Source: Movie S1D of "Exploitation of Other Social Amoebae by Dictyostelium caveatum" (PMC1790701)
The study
The authors mix D. caveatum with other social amoebae under starvation and use live-cell microscopy to examine how the species interact, as single cells and during development.

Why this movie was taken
It extends single-cell observations made with D. discoideum to other Dictyostelid species. D. caveatum, labelled with Cell Tracker Red (a dye marking those cells) and pointed out by red arrows, was incubated with one other species per experiment in starvation buffer (SorC) in a glass-bottom dish. No label is described for the other species. The text names D. aureostipes, D. fasciculatum, D. mucoroides, D. rosarium and P. pallidum; the file opens with the title "D. aureostipes" and probably shows the species one after another, but their order is not stated. Phase contrast and fluorescence, 40x objective, images every 5-10 s. A clock starts at 00:00:00 and may restart with each clip; it is not visible in the last frame. No scale bar is visible in the two frames seen. Red or arrows may not show in every frame.

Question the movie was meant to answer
How do D. caveatum amoebae behave when they meet amoebae of other species, and does this differ between species?

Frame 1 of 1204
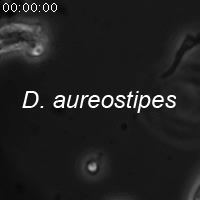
Social amoebae live as single crawling cells that engulf bacteria, pushing out actin-rich pseudopods and pulling up the rear with myosin II. In nutrient-free buffer such as SorC they have no bacteria to eat, and over hours they normally turn to chemotactic signalling and aggregate into a multicellular fruiting body. D. caveatum is an unusual member of the group: earlier work described it as able to feed on other dictyostelids and stall their development. The mixture therefore asks what a D. caveatum amoeba does on touching a cell of another species: ignore it, adhere, follow it, or use its phagocytic machinery on it, and whether the partner's identity matters.

At time zero, with D. aureostipes as the named partner, the cells are sparse and no encounter can be identified. An elongated, phase-bright body with a small rounded knob at its end enters from one side and is probably one or more amoebae. A thin, dark process opposite may be part of a flattened cell, though a still frame cannot confirm that. The small, refractile sphere between them could be a rounded cell, a spore or debris. No Cell Tracker Red signal or arrow is evident, so I cannot yet assign any cell to D. caveatum, and motility has to await later frames.

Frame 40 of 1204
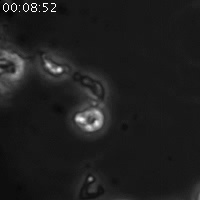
The D. caveatum amoeba has probably eaten its first D. aureostipes cell. The arrow marks it from 03:16, when it crawls in from the edge, thin and granular, and it meets a small, slender amoeba by about 04:00. By 04:40 that amoeba is no longer separate: a dark arm sticks out of D. caveatum where it lay, and a dark-edged lobe lies inside the predator's outline. The arm shortens and is nearly gone by 06:18, and D. caveatum becomes a compact, bright ring by 07:28. This fits phagocytosis, with actin wrapping the prey and the cortex then tightening round it. I infer uptake from two cells becoming one; no cup is seen closing. The slender cell could instead have crawled off to become the branched amoeba seen nearby at 04:40, but that would need an unusually fast move, and the branched cell is blurred at first, as if settling from above.

Two other slender cells have since crawled up, and one now bends so that its end almost meets the compact D. caveatum, with small protrusions bridging the gap. This may be probing, attraction or chance, and it has not led to uptake. The small sphere seen at the start also crawls, so it was an amoeba.

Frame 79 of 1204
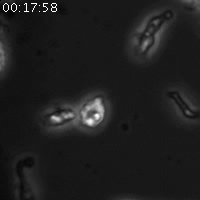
The D. caveatum amoeba, probably already holding a meal, now meets further cells without taking them. The bending partner glided along its edge and crawled away intact by about 13:00, so the bridging was a transient touch. Through this, D. caveatum stayed in place and rounded up smoothly, which fits a tense actomyosin cortex with few pseudopods while it handles what it has taken in. A full predator may have little spare membrane or cortex for another cup, though that is a guess. Another slender amoeba passed nearby without stopping, arguing against strong attraction of every neighbour.

A second, phase-bright amoeba then approached and by 16:34 met D. caveatum in a blurred, ruffled contact. It probably climbed partly out of the focal plane or was probed by actin-rich protrusions from one or both cells. By 17:58 it lies end-on beside D. caveatum, still with its own outline, while D. caveatum has lost its round shape and extends a blunt point away from the partner's axis. Contact may have triggered this protrusion, though spontaneous repolarisation is equally possible. No uptake of either neighbour is visible.

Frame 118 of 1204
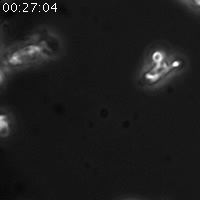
The D. caveatum amoeba switches from sitting still to crawling, after further contacts that end without uptake. The end-on partner withdrew intact by 19:22. A branched, slender amoeba then ran along the still-rounded D. caveatum and crawled away past it, separate again by about 21:30 and soon out of the field. These partners were not held, in contrast to the first one.

With no neighbour near it, D. caveatum then pushes out a short, refractile knob by about 22:10. By 22:52 this is a narrow extension, and by 24:16 the whole cell is one elongated outline that advances with the bright tip leading and a dark, narrow rear. The extension is therefore the cell's own leading end: it repolarises, with actin pushing the front and myosin II retracting the tail. Bright bodies lie in a row inside it. They fit phagosomes holding the earlier meal, though vacuoles would look similar.

By 27:04 the body is suddenly forked, one arm ending in a bright-rimmed ring: perhaps a raised protrusion or a contractile vacuole. No other cell is touching it, so this is not a new capture. With no arrow here, identity rests on its continuous track.

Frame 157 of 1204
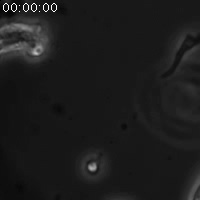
The D. caveatum cell, followed by continuity, is now fully motile. The forked body at 27:04 folds up by 28:28 with a bright-rimmed ring still present, then stretches out by 29:52 with bright inclusions inside one outline and no distinct ring. The ring could have been a raised protrusion that retracted, or a contractile vacuole that emptied (these cells pump out water in dilute buffer such as SorC). No neighbour touches the cell in this time, so the ring is not a partner being taken up. The inclusions fit phagosomes from the earlier meal, but without a prey label vacuoles remain possible. By 31:16 the cell lies at the edge of the field, and it has almost left this area by 33:22. Meanwhile, other amoebae keep spreading and crawling, so the neighbours are not generally immobilised.

The clock then restarts at 00:00:00, and the knobbed body, refractile sphere and dark process match the opening scene. This is therefore a replay with D. aureostipes, not new cell behaviour or another species.

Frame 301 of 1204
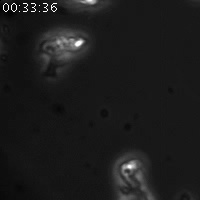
The D. aureostipes encounter is playing again, without arrows: this is not a second, independent encounter. The replay shows other moments of the same events and supports the reading that D. caveatum fed once. At 04:12 the slender amoeba presses against the incoming granular cell, and by 04:54 to 05:36 one oval outline holds a dark lobe, with a dark tip still sticking out. The tip is withdrawn by about 07:00, and the cell is compact and ring-like afterwards. Internalisation of prey by actin-driven wrapping fits this better than overlap, because the two outlines become one and no partner is seen to come back out.

The later partners at 11:12 and 16:48 touch the rounded cell and leave. At 22:24 a refractile tip pushes out of the rounded cell itself, with its own dark outline and no amoeba beside it, so it is the front of a repolarising D. caveatum. By 28:00 the same body is folded and packed with bright inclusions, which fits phagosomes, though vacuoles remain possible.

By 33:36 that cell is leaving at the edge. Another granular amoeba with a dark, branched extension and a third newcomer are crawling, and I cannot assign these to a species.

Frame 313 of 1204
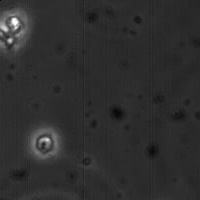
The movie has moved to a different field, probably a new experiment with another partner species, so these amoebae do not continue the D. aureostipes encounter. Without a clock, title, arrow or dye signal here, I cannot name the partner, assign D. caveatum or give a rate.

One amoeba begins as a thick, phase-bright body with a thin, dark, branched extension, then refolds repeatedly as it shifts toward the edge of the field. Actin-driven protrusion with myosin II retraction would explain this, although the second bright end that appears could belong to an attached neighbour.

A large, granular amoeba leaves the field while a smaller teardrop-shaped one appears nearby, rounds up and becomes less refractile, with internal detail now visible. It is probably settling and flattening onto the glass, though a focus shift could contribute. It may have drifted down, crawled in or separated from the granular cell. It remains isolated, so its rounding is not evidence of attack, and no engulfment is visible.

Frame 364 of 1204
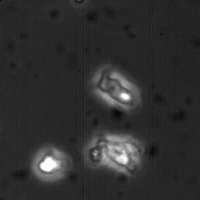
Three D. caveatum amoebae, each arrowed, enter this field, and each takes a smaller partner cell, the clearest feeding so far. The small settled cell now lies against a second one, which probably landed beside it, and a third small, refractile cell lies apart.

The first D. caveatum arrives thin and branched and reaches the lone refractile cell. The two touch, then form one dark-rimmed body with lobes inside, which becomes smoothly round; no partner crawls away. The second, slender and dark, clasps the nearer of the pair: two outlines lie inside one elongated body, which tightens into an oval holding two bright bodies. The third pushes past it and spreads over the remaining partner, whose bright tip is still separate at first contact and then lies within one large, inclusion-packed cell. Phagocytosis, with actin wrapping the prey, fits all three. I infer it from two cells becoming one, since no cup is seen closing.

D. caveatum is thin when hunting and compact and bright after a capture. The first later becomes lobed and V-shaped, so its rounding was reversible. A small knob trails the third; it is already there before that cell has covered its prey.

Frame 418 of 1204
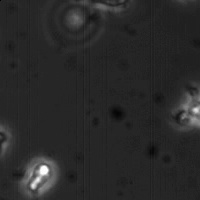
The three fed D. caveatum amoebae, identified by following the arrowed cells, now behave differently from one another. The third, packed with inclusions, crawls away with its small knob. It becomes compact, then pushes out thin, dark extensions on different sides, contracts into a bright mass, and is leaving the field by the end. The extensions could be flat, actin-driven pseudopods, or parts of the prey not yet fully enclosed. The knob, with its own dark outline and refractile grains, trails as the body advances, so it is firmly attached. It could be a retracting tail or a fragment; it neither shrinks visibly nor passes inside, so it shows no further uptake.

The second stays nearly in place as a bright, rounded cell, then elongates with a bright end. A phase of tight cortical tension after a capture, perhaps while the meal is compacted and digested, would fit, and it is reversible. The first refolds repeatedly, with bright inclusions, and crawls out. Capture therefore does not stop these cells moving for long. Slender newcomers enter, and a blurred, ringed sphere is probably a cell above the focal plane.

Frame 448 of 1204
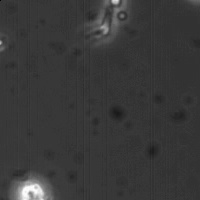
The second D. caveatum, bright and elongated after its earlier capture, has met another cell and is now in a much closer contact. A second phase-bright body comes in from beyond the field edge and joins its far end. Their outlines swirl together, then contract into one compact, brilliant mass with dark pockets and a curved rim, which persists to the end. This could be another cell being drawn into an actin-driven phagocytic cup, or two amoebae gripping and climbing over each other; the dark pockets could equally be vacuoles. The field edge cuts off part of the pair and the newcomer is unlabelled, so I cannot say whether it is prey or another D. caveatum, nor which cell would be taking in the other.

The inclusion-packed D. caveatum has left with its knob still attached. The blurred sphere disappeared early, which fits a cell or particle drifting above the glass. A slender amoeba enters, retracts briefly, then extends a dark, branching front, probably flat pseudopods. The small ringed sphere beside it stays in place as the amoeba advances, so it is apparently neither towed nor swallowed.

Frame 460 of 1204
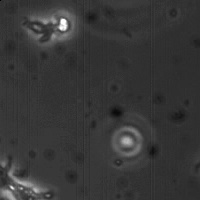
The recording has gone back to its own beginning, so the same amoebae are starting over and no new partner species is being shown. The old scene and the opening overlap as semi-transparent images before the old one fades. The bright mass of the last contact therefore neither unfolded nor disappeared through any act of a cell; its outcome is simply not shown.

In the opening scene, a slender amoeba crawls with its flat, dark front and a bright, rounded end. The front splits into several arms while the bright end becomes two-lobed, fitting actin-driven pseudopods ahead of a thicker, myosin II-contracted rear. The bright end could instead be a second attached cell.

A granular amoeba at the field edge stretches out, its inclusions lined up along the body and a small knob at its tip. It is the same cell that left the field the first time. A ringed sphere, probably an unattached cell above focus, drifts across rapidly. No D. caveatum has yet arrived, if the order of events holds, so nothing here bears on feeding.

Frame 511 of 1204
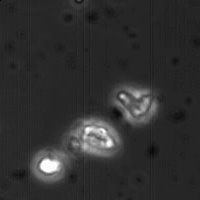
The three captures are being shown again, without arrows, so they add no new events but do show moments between the earlier views. The first D. caveatum, thin and branched, reaches the small refractile cell. At the next view two or three bright lobes press together, and then one dark-rimmed body with inner lobes lies in their place; no cell leaves. Meanwhile two small partner cells lie touching. The second, slender D. caveatum comes alongside, and one partner ends up as a bright body at the end of a single elongated outline, then within a compact oval.

The third D. caveatum squeezes past, stretches along the remaining dark, bright-tipped partner, and covers it end to end. The result is one large cell with dark and bright inclusions, beside the compact second cell, which turns strongly refractile. The prey passes from beside the predator to inside its outline within a few views, which fits actin-driven phagocytosis of whole cells, although cup closure is not resolved. A small knob stays at the third cell's rear.

The first D. caveatum loosens from smooth round to lobed and V-shaped, so its rounding was temporary.

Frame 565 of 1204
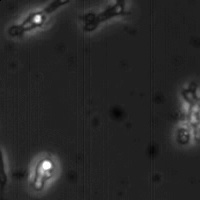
The replay continues after the captures: the third D. caveatum crawls off with its knob, the second unfolds in place and the first refolds its way out, in the order already described. These are the same three predators and should not be counted twice.

The third pushes out several dark, round-tipped arms, gathers into a brilliant mass and crawls toward the field edge, with the grainy, dark-rimmed knob at its rear throughout. The arms could be its own pseudopods or parts of prey still working against its cortex. The knob stays about the same size and still follows when a gap opens, probably on a thin tether. Because it was present before the prey was enclosed, a persistent tail fits better than a remnant of that meal, though a fragment from elsewhere remains possible.

The second stays compact, then becomes two-lobed and extends a narrow process, so its actin cortex can still repolarise after feeding. Slender newcomers enter without touching it. No further uptake is visible in this stretch, which fits predators that are handling a meal more than searching for the next.

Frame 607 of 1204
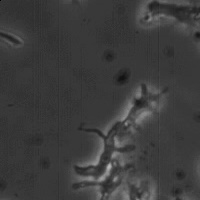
The replayed encounter ends again with two amoebae in one tight contact, still without proof of feeding. The bright, elongated cell contracts lengthwise as a second bright, rounded body meets its far end. Their outlines swirl together, then tighten into a smaller ring-like mass by the last view of this field. Strong cortical actomyosin contraction during gripping or engulfment would explain this, but the edge cuts off the pair and no cup closure is visible. The granular cell leaves with its knob and the slender newcomer enters as before, so this adds no independent event.

The last frame is a different recording, probably a new partner species, since the background pattern has changed too. Here amoebae lie in an elongated, branched group, dark in phase and therefore probably thin and well spread, with several blunt or forked pseudopods. Granular material along one side could be thin lamellae or another cell pressed against them. The group could reflect chemotactic gathering, an attack or chance contact; one still frame cannot decide, and no arrow or dye signal identifies D. caveatum.

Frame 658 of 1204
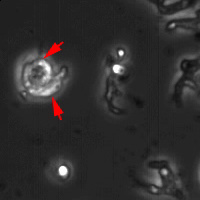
Two arrowed D. caveatum amoebae converge on the same small pair of partner cells and probably eat both. Two small cells settle and lie joined end to end by a thin neck. One D. caveatum reaches in from the edge with a long process and closes round the upper cell, so that a bright body with a dark centre replaces it. The second crawls up from the other side, with two bright beads at its rear. The lower partner cell remains briefly beside them, small and rounded with a bright inclusion, then is drawn against the complex and is no longer distinct; no cell is seen leaving. The complex is now a granular disc partly enclosed by a bright crescent that ends in an arm. Actin-driven wrapping of prey by two predators fits this, though no cup is seen closing and the two D. caveatum are also curled round each other.

The unarrowed amoebae, probably the partner species, stay thin and branched, crossing the field with many pseudopods. The earlier branched group was therefore a passing arrangement, not a lasting aggregate. Near the complex, a small forked amoeba rounds into a refractile sphere in place; nothing touches it, so this is not an attack.

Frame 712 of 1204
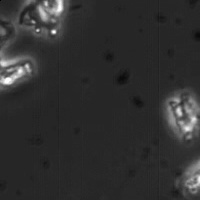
The complex opens into two granular bodies lying end to end, one arrow on each, so two separate D. caveatum cells were curled together, most likely over shared prey. They do not merge. A slender partner amoeba then presses along their side and is soon no longer separate; dark arms and later a dark stem stick out of the complex where it was, so it may have been seized too, although the stem could be a pseudopod. The two bodies finally stretch and part, one toward each field edge. A bead that trailed on the complex follows the upper one. In a companion movie of D. caveatum alone, the authors report that these cells do not eat each other and separate on contact. Their long association here is therefore better explained by the prey between them.

The nearby refractile sphere flattens into a small elongated amoeba, so its rounding was reversible. A third arrowed D. caveatum, forked and thin, enters beside it. The small cell is then no longer separate, and one long body with a bright end lies in its place, which shortens into a brilliant oval at the edge. This is probably another capture. The other slender cells have crawled out, which does not by itself show predation.

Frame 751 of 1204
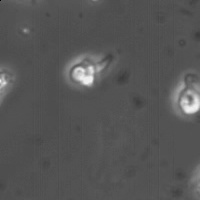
Another probable capture follows as amoebae return to the open field. The group at the field edge sends out a long, thin arm and then withdraws. A large branched body and a slender, beaded amoeba enter together. The branched body gathers into a granular oval with a lobed segment still projecting at one end; the segment shortens, and a single brilliant sphere remains. This could be one D. caveatum drawing a partner in by actin-driven wrapping and then tightening its cortex, or one amoeba retracting its own pseudopods, since neither is arrowed. The slender, beaded amoeba stays separate throughout and crawls out at the edge intact, so it was not the meal.

The sphere soon reopens: it elongates around a dark-outlined fold and later pushes out a narrow, dark-tipped process from several bright lobes. The lobes fit phagosomes or vacuoles, and the process fits the cell's own repolarising front.

The other bright cell, near the opposite edge, is the third D. caveatum after its probable capture. It extends a long beaded process, retracts it and rounds up, then shows a knobbed one. Repeated protrusion fits better than a second ingestion.

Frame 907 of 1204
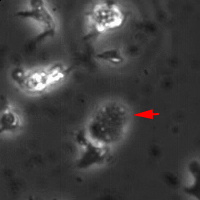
The encounter with the two *D. caveatum* cells is replayed, now without arrows, so it should not be counted twice. The extra views support shared feeding. The two small partner cells again lie joined; one *D. caveatum* closes round the upper, and the lower, small and rounded, is pressed against the complex and then lost from view without crawling off. The bright knob at the complex's end is not that neighbour: the same beads already trail at the rear of the second *D. caveatum* as it arrives, so they belong to its tail or were picked up earlier. The two predators again open, lie end to end and part.

The last frames are a new recording, titled *D. rosarium*. The arrowed *D. caveatum* is a broad, granular oval, well spread and much less refractile than nearby compact cells. A dark, irregular amoeba, probably *D. rosarium*, abuts one end across a bright, curved rim. That rim could be an actin-rich ruffle or the start of a phagocytic cup, but it could equally be a contact halo. No uptake is visible yet.

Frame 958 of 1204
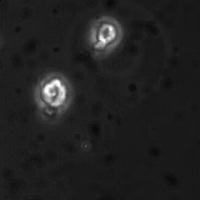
With D. rosarium, one D. caveatum amoeba divides and two go on to make probable captures. The bright rim led to no uptake: the dark neighbour crawls away. The broad granular oval lengthens, narrows at its middle and splits into two rounded granular bodies of nearly equal size, joined by a thinning bridge before they part. This is cytokinesis, with myosin II pinching the furrow, and it shows the cell was healthy and probably had been feeding.

The arrowed daughter becomes slender and branched and crawls toward the edge. There it meets a cell that has just settled; a bright bead-like partner lies at its end, then is no longer separate, and a compact, ringed, short-tailed body remains. A second arrowed D. caveatum reaches another settled, phase-bright cell, stretches against it and over it, and the two become one disc with dark pockets and a small tail. In both cases two cells become one and none is seen leaving, so phagocytosis followed by cortical tightening is the best reading, though no cup is seen closing. The field is now emptier because other amoebae crawled out, which does not by itself show predation.

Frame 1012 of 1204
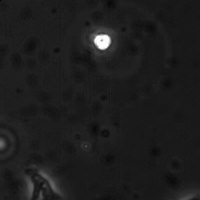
The two D. caveatum cells that probably fed with D. rosarium take different courses, and neither is seen to release a partner. The disc with dark pockets spreads into a granular body with two segments, stretches, and crawls out of the field. A predator repolarising with its meal inside fits this, since fed cells in the earlier recordings also reopened and moved; it could still be gripping something, but no second cell comes away before it leaves.

The ringed, short-tailed cell hardly moves. It pulls in its tail and becomes a bright sphere. One slender amoeba brushes round it and moves off intact. The sphere then loosens into an elongated form with bright inclusions as another dark, slender amoeba meets its end. That amoeba is gone soon afterwards, and the cell tightens again, ending as a smaller, more refractile sphere. Cortical actomyosin probably makes it thicker and less spread, and digestion of a meal could contribute. These contacts show no further uptake, as with the rounded D. caveatum beside D. aureostipes.

Slender, branched amoebae, probably D. rosarium, re-enter and cross, so the emptier field had not meant they were eaten.

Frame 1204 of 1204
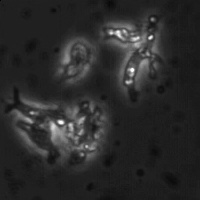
After its long rest, the rounded D. caveatum becomes active again, and a small cell beside it is probably taken by another amoeba. A small, dark-rimmed sphere settles next to it and stays there untouched while D. caveatum pushes out short lobes. More slender and granular amoebae then enter, and one reaches D. caveatum, which stretches into a bright, beaded rod and moves off. A thin, dark, curved amoeba now lies over the small sphere, and soon a single granular disc is seen and the sphere is not. This fits engulfment, but the taker carries no arrow. Below, branched cells gather tightly round a granular one.

The recording is then repeated without arrows: the granular D. caveatum divides, two predators reach settled cells and become compact, and one tightens stepwise from an oval with folds to a brilliant sphere. The last frame shows the same crowded scene that ended the first showing, not its opening.

Across the movie, arrowed D. caveatum cells repeatedly meet small partner cells, after which one compact cell remains. This fits phagocytosis of D. aureostipes, D. rosarium and two partners I cannot name. No cup is seen closing, and these few encounters cannot rank the species.

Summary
Starving amoebae crawl by actin-driven protrusion and myosin II-driven contraction, and the same machinery forms phagocytic cups. The movie holds four recordings, each shown twice: about frames 1–301, 302–601, 602–903 and 904–1204. The first is titled *D. aureostipes* and the fourth *D. rosarium* (frame 904); no title for the second and third was seen.

With *D. aureostipes* (clock 00:00 to 33:36), arrowed *D. caveatum* met a slender amoeba at about 04:00, which was no longer separate by 04:40. The predator rounded up by 07:28, let three later neighbours leave intact (by about 21:30), then repolarised and crawled off with bright inclusions. In the second recording, three arrowed *D. caveatum* each took a small partner cell (325–352). In the third, two arrowed cells took a joined pair of small cells and then parted (640–706), and a third arrowed cell probably took another (679–700). In the fourth, one *D. caveatum* divided (904–925) and two arrowed cells probably took settled cells (937–952).

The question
*D. caveatum* amoebae approach, wrap and apparently ingest living amoebae in all four recordings, so the predation seen with *D. discoideum* extends to the species filmed. Uptake is inferred: two cells become one and no partner leaves, at interleaved moments in both showings, but no cup is seen closing and the prey carry no label. In the companion movie S1B, with fluorescent *D. discoideum*, similar merging and rounding is ingestion, and part of a prey cell can escape. Not every contact ends in feeding: recently fed, rounded cells often let neighbours go, and slender, spread partners often passed by. The captures here involved small or newly settled cells. With so few encounters per species, two partners unnamed and no matched prey sizes, differences in rate or success between species cannot be judged.

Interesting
1. *D. caveatum* is thin and branched before capture, then compact and refractile, often in place for a long time before it repolarises. It may be closing and compacting the phagosome, or pausing to digest. I am fairly confident of the sequence, less of its cause. F-actin and myosin II reporters with a pH-sensitive prey label would separate these.

2. Two arrowed *D. caveatum* stay pressed together over shared prey, then part without eating each other (646–706). In the companion movie S1C, *D. caveatum* alone do not ingest each other and separate on contact, yet a review reports that they nibble one another (PMC8616307). Prey may hold them together, or recognition may stop an attack. My confidence in the pairing is high and in its purpose low. Pairs with and without prey would test it.

3. Some fed cells tow a grainy knob of stable size (346–427). In two cases the knob or beads were there before the prey was enclosed, which favours the predator's own tail over a bitten fragment, with moderate confidence. Differently labelled membranes would show whose it is.

